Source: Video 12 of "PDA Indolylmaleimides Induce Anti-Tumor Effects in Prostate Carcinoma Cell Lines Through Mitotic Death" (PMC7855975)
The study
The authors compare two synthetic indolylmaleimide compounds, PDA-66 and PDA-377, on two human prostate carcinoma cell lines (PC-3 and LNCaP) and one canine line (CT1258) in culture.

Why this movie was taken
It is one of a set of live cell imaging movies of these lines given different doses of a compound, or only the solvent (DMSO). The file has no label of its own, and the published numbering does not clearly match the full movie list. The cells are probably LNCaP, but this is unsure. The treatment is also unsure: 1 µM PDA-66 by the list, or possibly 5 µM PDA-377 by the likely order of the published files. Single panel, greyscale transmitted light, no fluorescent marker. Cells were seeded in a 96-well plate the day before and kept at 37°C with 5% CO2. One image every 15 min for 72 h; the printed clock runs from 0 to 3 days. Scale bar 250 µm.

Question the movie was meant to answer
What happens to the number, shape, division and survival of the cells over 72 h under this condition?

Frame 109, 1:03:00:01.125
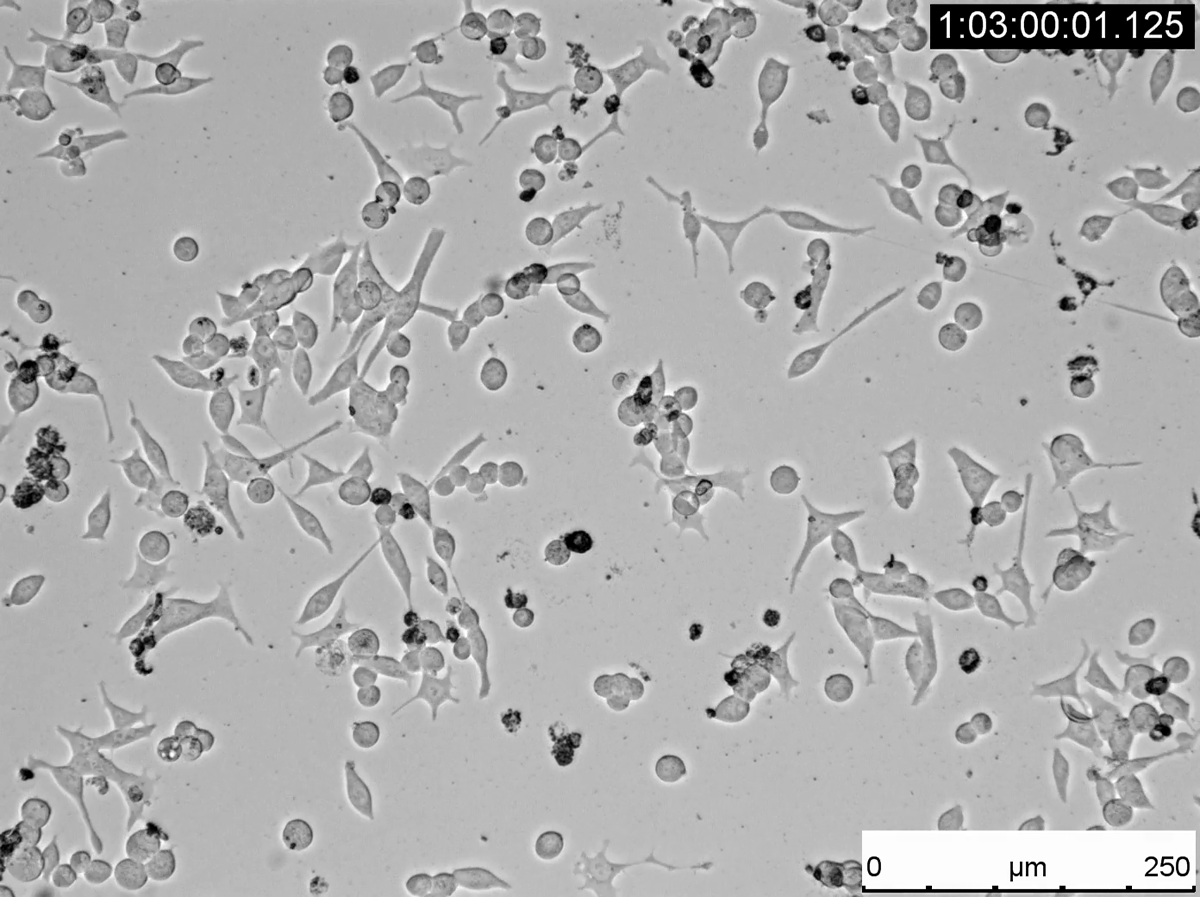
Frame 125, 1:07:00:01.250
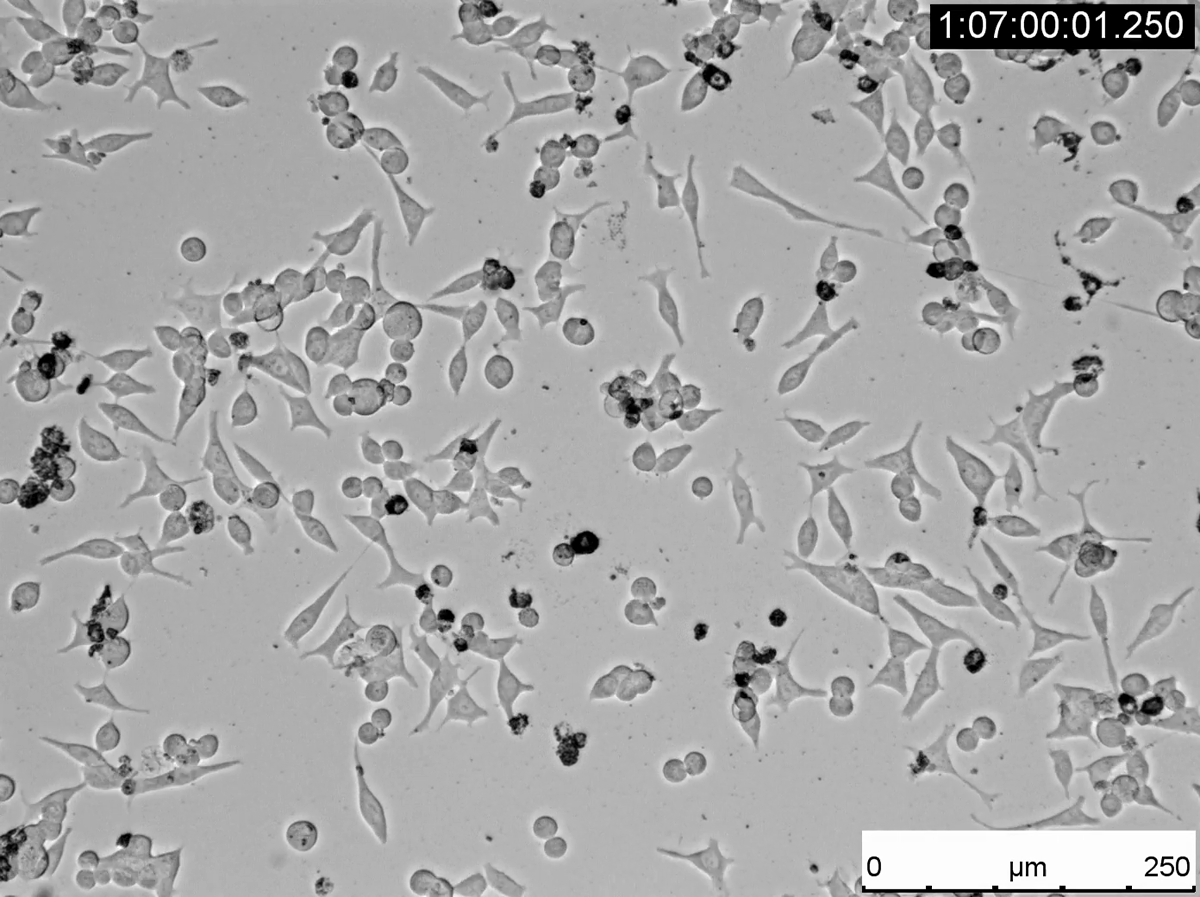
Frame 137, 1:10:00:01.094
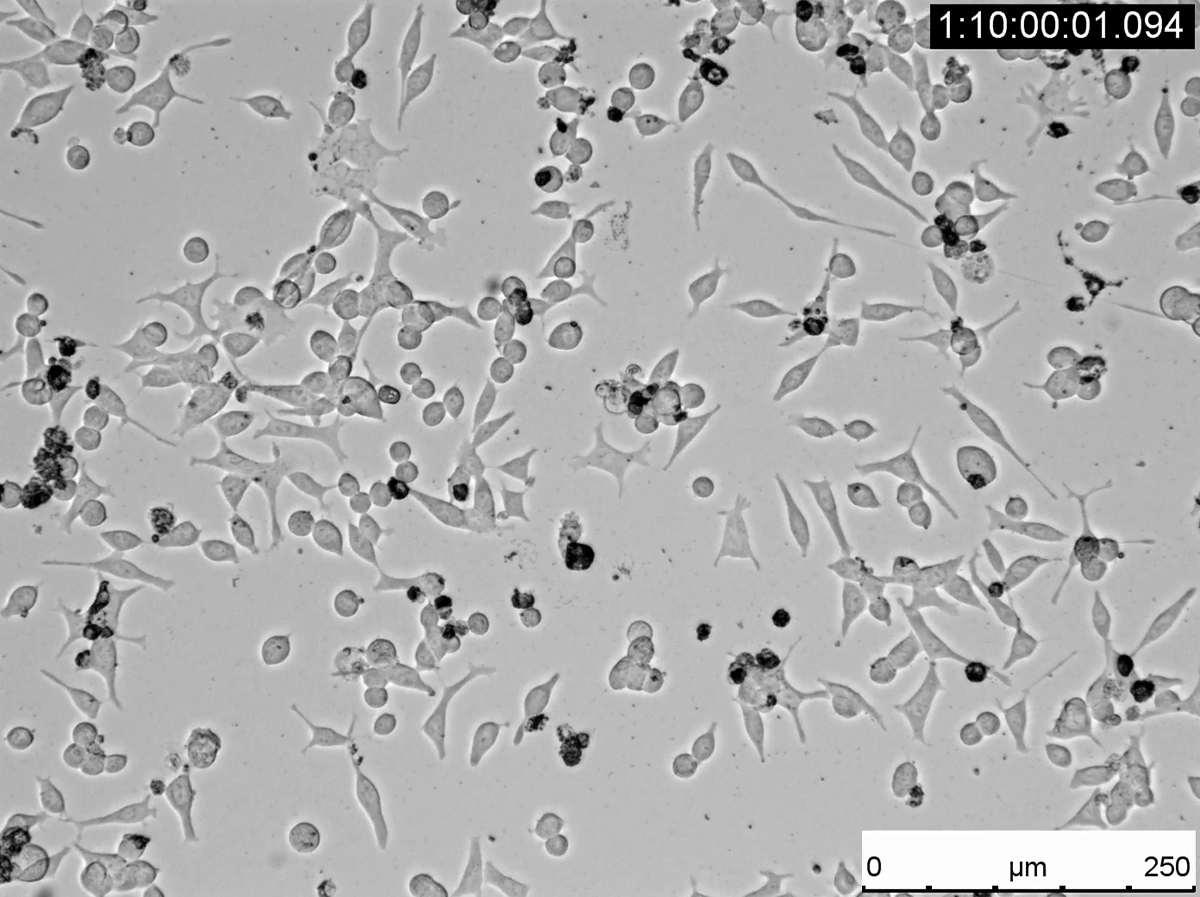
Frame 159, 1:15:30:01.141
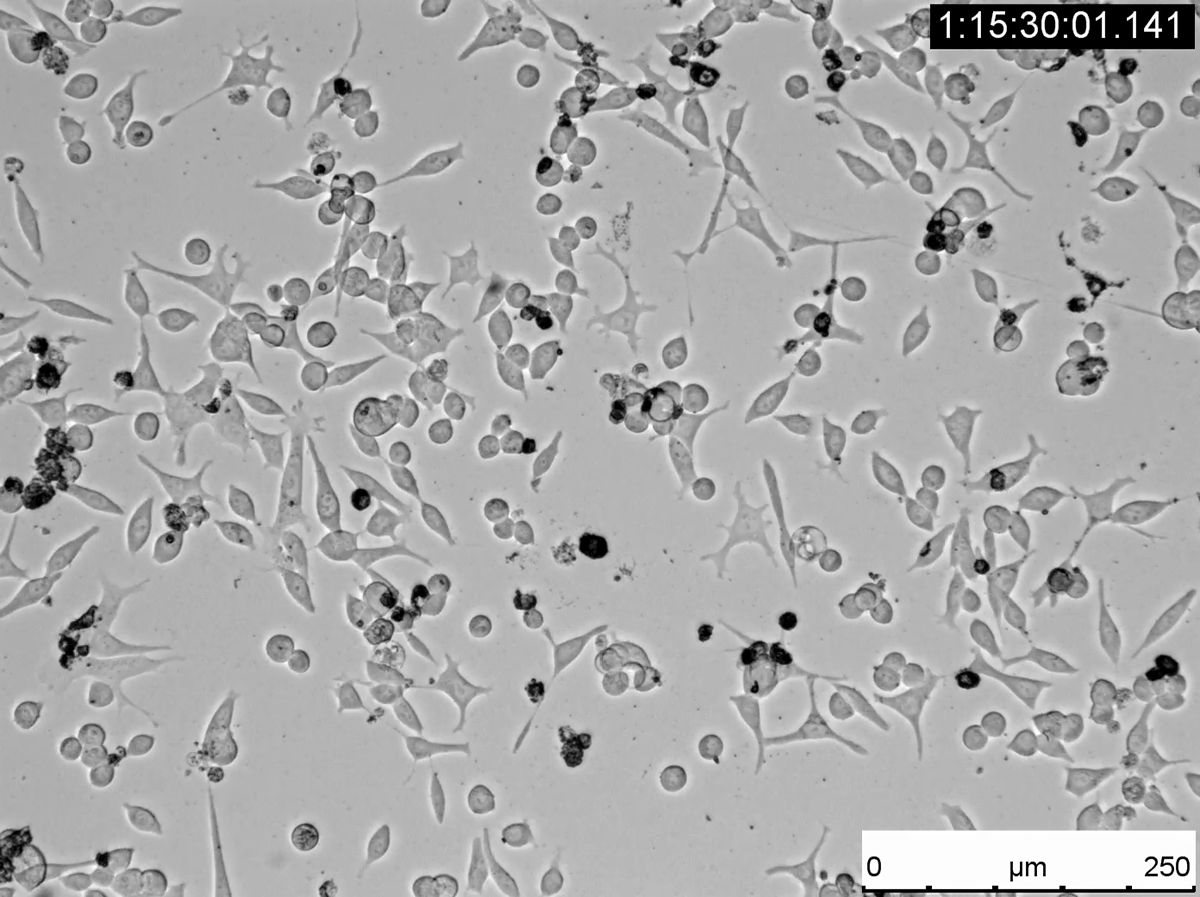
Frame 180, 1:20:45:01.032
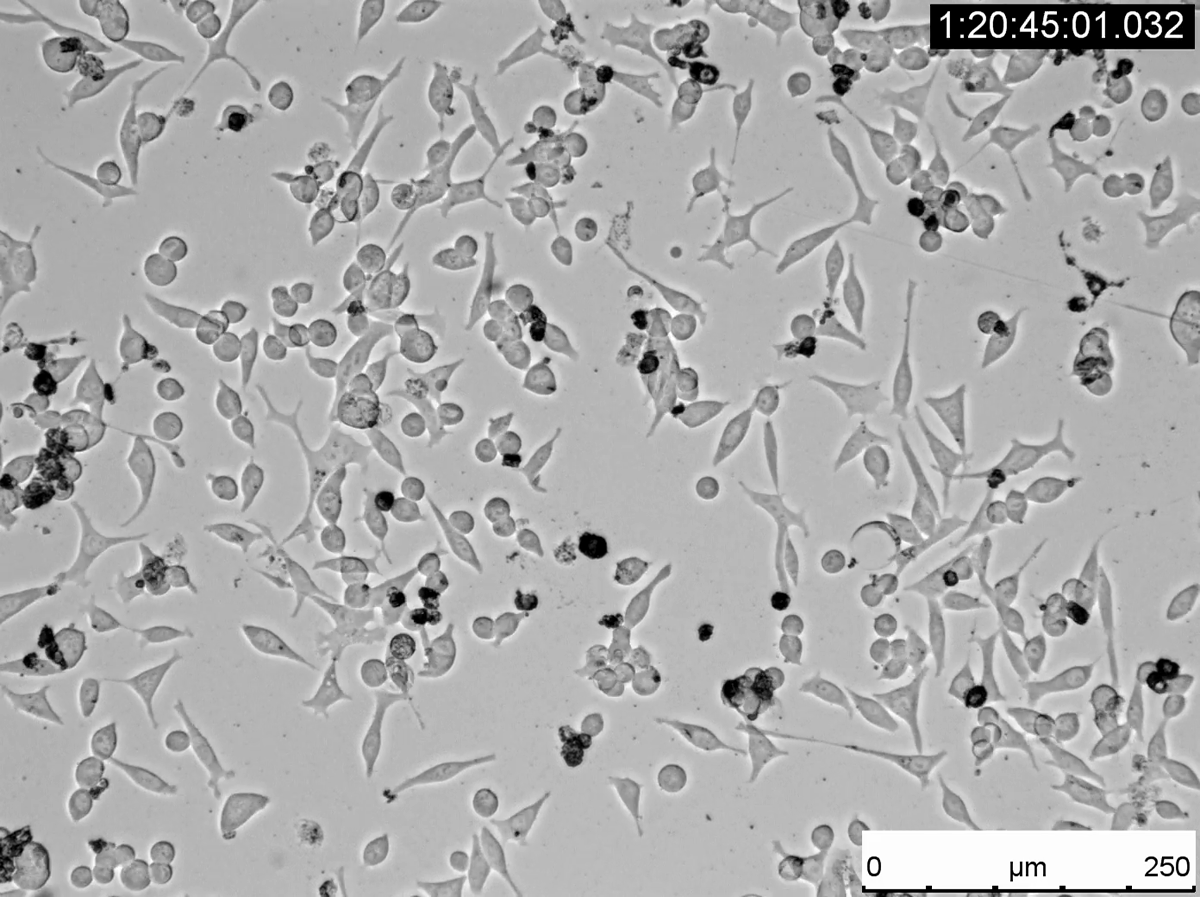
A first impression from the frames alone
A detached pair multiplies without spreading, compacts into one smooth ball, then reopens and spreads at its edges. Frames show a pair that stayed round from the start become three lobes, then four by about 26.5 h. It takes in another sphere, becomes a single smooth-edged ball with internal contours at about 37 h, and returns to separate lobes. Tapered cells surround it by about 45-49 h. Established knowledge: strong cadherin adhesion plus cortical tension compacts embryos and tumour spheroids. Inference: this could be anchorage-independent, largely clonal growth with a reversible compaction, a small spheroid forming beside a monolayer of the same cells. Temporary cell-in-cell entry at the ball stage is an alternative.

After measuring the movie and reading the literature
A round cell pair grows, clumps, then spreads
An isolated pair of round cancer cells divides twice while still rounded, is joined by a second pair that wanders in, rounds up as a mound for about an hour and then loosens and spreads, and two other small clumps followed in these movies also pack together and then spread.

Three limits come first. Attachment to the dish, cadherin and tension cannot be tested here; labels of cell line and dose are uncertain; and the long rounded growth was not found in the two similar-looking sister movies (0 of 6 objects in Video 4, 0 of 6 in Video 13).

What is seen is one real but mixed event. A pair of rounded cells stays in place for 22.5 h while its area nearly doubles, 648 to 1222 px. At frame 92 one lobe becomes two, and at frame 105 again, with no other cell near. So 2 of 2 first added lobes are divisions. At frames 125-130 one member spreads and re-rounds, so 'without spreading' fails. A tapered cell and its round companion then come from above, round up as a doublet and join at frames 135-136. The ball at 37 h thus holds about six cells, two of them immigrants.

The newcomers slide onto the others. Solidity reaches 0.955 and circularity 0.83 at frame 149, then both fall as a flat protrusion emerges by frame 154; debris sharpness is steady, so focus is not the cause. The footprint falls only 16% and exceeds that of a six-cell sphere. At frame 150 a lobe still shows beneath the rest. A mound of overlapping cells fits better than a fully compacted ball (inference). Later lobes, at frames 157-165, may be divisions or cells unpeeling; full zoom did not settle it.

Packing followed by spreading occurs in 3 of 3 clumps traced, all chosen because they packed. A second pair in this movie loses about 10% of its area and spreads at frames 105-111. A four-lobe clump in the untreated-looking Video 4 loses about 18% from frame 78 to 92 and opens at 108. That makes packing ordinary. Rounded growth with division was seen in 2 of 3 isolated pairs in the main movie, while the third spread; since Video 4 gave none, treatment or well may contribute.

The paper mentions clusters with PDA-66 and shows them in Figure 1; Figures 2-4 and the text follow no clump. Weak LNCaP attachment, compaction of tumour aggregates and switching between suspended and attached growth are in print. What is left is one timeline, not a new process. I favour sticky, weakly attached cells dividing, meeting, piling up and spreading, at about 75%. Active compaction and brief cell-in-cell entry remain open, and would need membrane labels, optical sections and calcium removal.

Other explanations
(a) Active, reversible adhesion- or tension-driven compaction: 3 of 3 chosen clumps lose area and gain or keep solidity, but only 10-18%, and cells sliding over one another gives the same; no label or calcium test possible here. About 30%, not exclusive of the best explanation. (b) Pure clonal anchorage-independent spheroid: against it, 2 of about 6 cells immigrate and one member spreads; about 5%. The narrower claim, growth and two divisions while rounded, stands for this clump. (c) Temporary cell-in-cell entry: inner contours are seen, but lobes reappear and overlap fits; about 10%, needs optical sections. (d) Drug- or well-dependent rounding that keeps pairs round: 2 of 3 pairs in this movie against 0 of 6 objects in Video 4; small numbers, uncertain labels, and the main movie also holds more debris; about 25% as a contributor. The paper's mitotic slippage with sister re-merging does not fit lobes that persist. (e) Focus or display artefact: under 2%. (f) All extra lobes crawl in: refuted for the first 2, true for the next 2, open for the rest.

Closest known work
Nearest: PMC4223027 (opened, passages): LNCaP in time-lapse, weak attachment, round and spindle forms, aggregation on collagen IV and laminin; no clump lineage or packing measure. PMC7847029 (opened, passages): MCF-7 aggregates compacting, measured by area and circularity every 15 min, looser when blocked in mitosis; forced non-adherent wells, no re-spreading. PMC11489281 (opened, passages): tumour lines switching between suspended and adherent growth in 2D culture; population counts. PMC6888667 (opened, passages): same group, lines and imaging with FX-9; aggregation and rounding, no cycle. PMC5041999 (abstract only): floating and adherent LNCaP spheres. What is left as new: only the single-clump timeline of two rounded divisions, two immigrants, about 1 h as a mound, then spreading.

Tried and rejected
A check detector missed the target and is not a null. A check recovered the target and gave 8, 10 and 22 candidates in the main movie, Video 4 and Video 13, mostly single large cells, corpses or loose neighbours, so no frequency is claimed. A check areas at frame 129 and after about 163 merge neighbours and were not used. Fixed-window follow-up in a check loses moving cells, so the 0 of 6 counts are for objects that stayed in view. My earlier statement that the second pair packs for some 12 h is corrected to about 8 h (frames 71-103). My earlier statement that no drug is needed is withdrawn for rounded growth and kept only for packing then spreading, subject to labels.

